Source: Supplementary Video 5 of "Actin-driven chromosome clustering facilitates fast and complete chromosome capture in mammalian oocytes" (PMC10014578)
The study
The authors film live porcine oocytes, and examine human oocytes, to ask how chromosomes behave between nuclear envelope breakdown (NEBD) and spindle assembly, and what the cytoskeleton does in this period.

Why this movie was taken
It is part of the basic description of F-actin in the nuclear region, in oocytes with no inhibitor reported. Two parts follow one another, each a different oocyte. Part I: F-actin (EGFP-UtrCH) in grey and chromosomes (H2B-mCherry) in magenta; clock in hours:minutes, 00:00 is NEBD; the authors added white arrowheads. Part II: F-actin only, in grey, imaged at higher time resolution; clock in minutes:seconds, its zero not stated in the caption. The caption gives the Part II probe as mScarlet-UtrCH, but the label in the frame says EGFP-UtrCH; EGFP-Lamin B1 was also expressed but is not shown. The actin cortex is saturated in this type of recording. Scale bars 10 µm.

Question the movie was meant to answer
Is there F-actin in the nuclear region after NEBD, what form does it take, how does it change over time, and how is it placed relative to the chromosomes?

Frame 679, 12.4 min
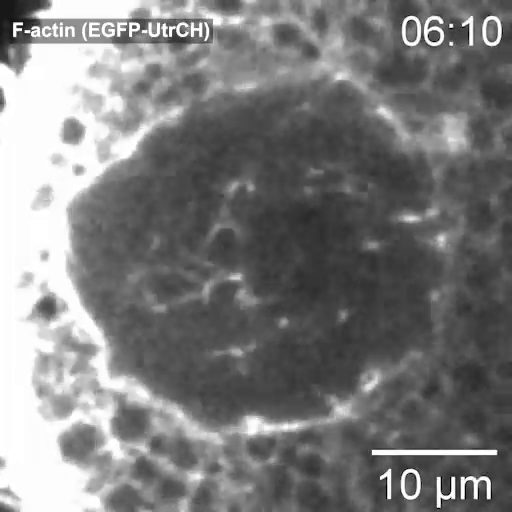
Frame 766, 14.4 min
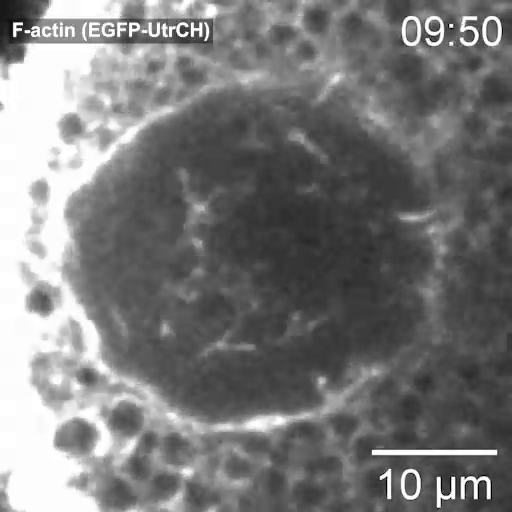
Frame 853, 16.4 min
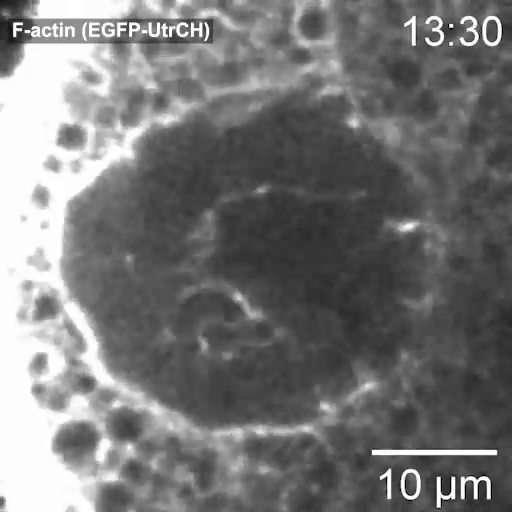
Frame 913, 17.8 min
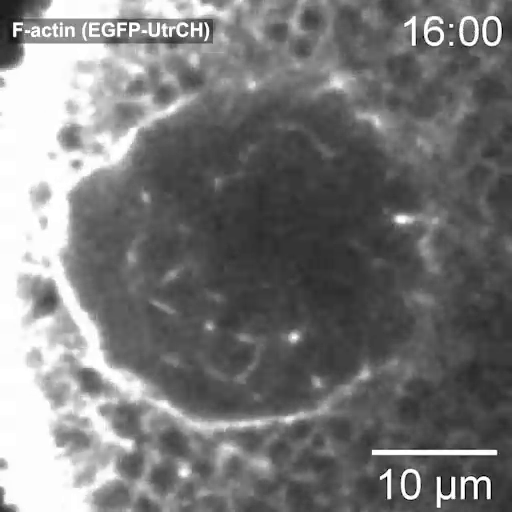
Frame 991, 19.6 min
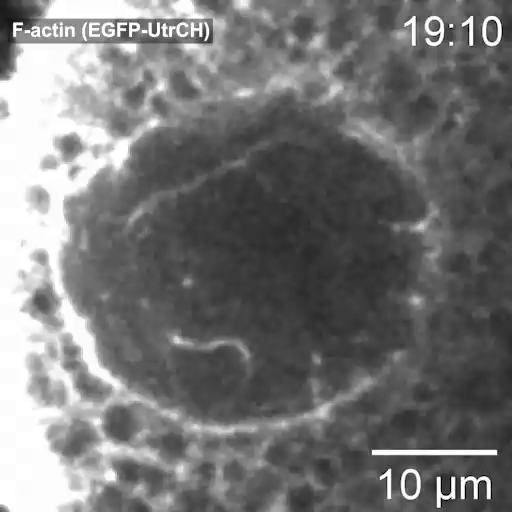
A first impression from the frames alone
Actin rings of about 3-5 µm form repeatedly, one with a dark interior, as if encircling an object. At 13:30 a cable arches, and by 13:50 it closes into a ring of about 4 µm whose interior looks darker than the nearby nucleoplasm. Other loops of about 3-5 µm appear earlier at different places. Random crossings should give varied loop sizes, although a larger loop of about 7 µm also occurs. A bivalent is of roughly this size in Part I and would exclude free probe, so one inference is that cables lasso single bivalents, a different mechanism from end-on pulling. A stiff filament bundle bending to a preferred curvature is an alternative.

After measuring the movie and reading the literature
One brief actin ring around a dark patch
In one pig egg cell, one of ten actin loops measured closed for under half a minute into a ring about 4 µm wide around a clearly dark patch that was still visible after the ring opened; chromosomes were not imaged, so it is untested whether the patch is one, and most loops held nothing unusually dark.

The test that would settle this finding cannot be run: the recording has no chromosome channel. Whether cables encircle chromosomes is therefore untested, and what could be measured speaks against the claim as a general one.

After nuclear envelope breakdown, cables fill the nuclear region of pig oocytes and help gather the chromosomes. The first reader proposed that they repeatedly form 3-5 µm rings around single bivalents. I measured ten loops in the one oocyte. Seven have interiors no darker than ordinary nucleoplasm, two are moderately dark, and one, at 13:50, is clearly dark. Random places enclosed by cables are not dark in general (median +0.8%). Loop sizes show no preference for 3-5 µm; most are under 2 µm. A dark ring interior that remains after the loop opens is found in one of ten.

That one event is real as an image. A cable arches at 13:30, closes into a 4.2 µm ring at 13:50 and is open by 14:10-14:20. The inside is about 15% dimmer than local background, as dark as only 0.28% of enclosed sites, and is still dark at 14:20-14:40 when only arcs remain. Cables have no dark flank, so this is not a halo. Yet the site was chosen by eye, is not dark before the ring forms, nearly fades at 14:10, and its later darkness is unremarkable if 1 µm of drift is allowed. An adjoining zone is darker still.

Could it be a chromosome? In Part I, 17 of 17 chromosome masses, and in Video 6, 17 of 19 regions, are darker in the actin channel than the median of their surround, and bivalents are about this size. Part I also shows a loop without chromatin and a dim gap bounded by cables with only weak chromatin signal. I put a chromosome and chance framing of darker nucleoplasm at about 40% each, another body at 15%.

The source is close to this reading. It reports cables on the surface of 85% of chromatin foci and a shell round the cluster, and its model figure draws a cable curving along one bivalent (Fig. 8d). It also states that mammalian chromosomes are not coated by actin, unlike starfish ones. What remains new is one brief closure round one unidentified patch. No capture, pulling or frequency is shown. Fast two-colour imaging in depth, with random network faces as control, would decide.

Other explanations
1. Chance closure of a network over naturally darker nucleoplasm: about 40% for 13:50, and the preferred account of most other loops. For: 7 of 10 interiors ordinary; enclosed sites not dark in general; no size preference; post-hoc choice. Against: only 0.28% of enclosed centres are as dark, and the patch outlasts the ring.
2. Another body (nucleolar remnant, lamina fragment, droplet, vesicle): about 15%. For: two Part I time points (frames 241, 271) show a dim gap bounded by cables with weak magenta, 12-19 versus 6.5, which may equally be out-of-focus chromatin. Against: nothing direct in Part II.
3. Stiff bundle with preferred curvature: under 5%. Against: broad sizes, polygonal loops.
4. Sharpening or compression halo: under 5%. Against: no undershoot; dark while the ring is open.

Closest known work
PMC10014578 (source, opened): nearest. Same cables, surface contact with single chromatin foci, and a drawn model of a cable curving along a bivalent (Fig. 8d). Left as new: one live, short closure into a ring round one dark patch of unknown content.
PMC6080919 (opened by passages): starfish Arp2/3 actin patches surround individual chromosomes; a dense coat, not a cable ring.
PMC5788506 (not opened, abstract opening): starfish network contraction by disassembly; no rings mentioned.
PMC12719554 (not opened, abstract opening): commentary on formin-dependent nuclear actin congregating chromosomes in embryos.
PMC8319318 (not opened, abstract opening): anillin-driven constriction of actin rings; a different structure.

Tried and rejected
First loop finder missed obvious loops including 13:50; two heavy scripts gave no output and were rewritten. A check counted faces below the nucleus; redone in an ellipse. Earlier sighting of the same body at 12:00-12:20 rejected: contrast -9.2, -3.4, +0.8%. Persistence at 05:10 and 10:00 tested and not found. Part I loop-versus-chromatin count gave only five faces, chromatin fractions 0.27, 0.90, 0.00, 0.51, 0.87: too few for a rate, and one face held none. Repeated rings with dark bodies, a preferred 3-5 µm size and a lasso mechanism are dropped.

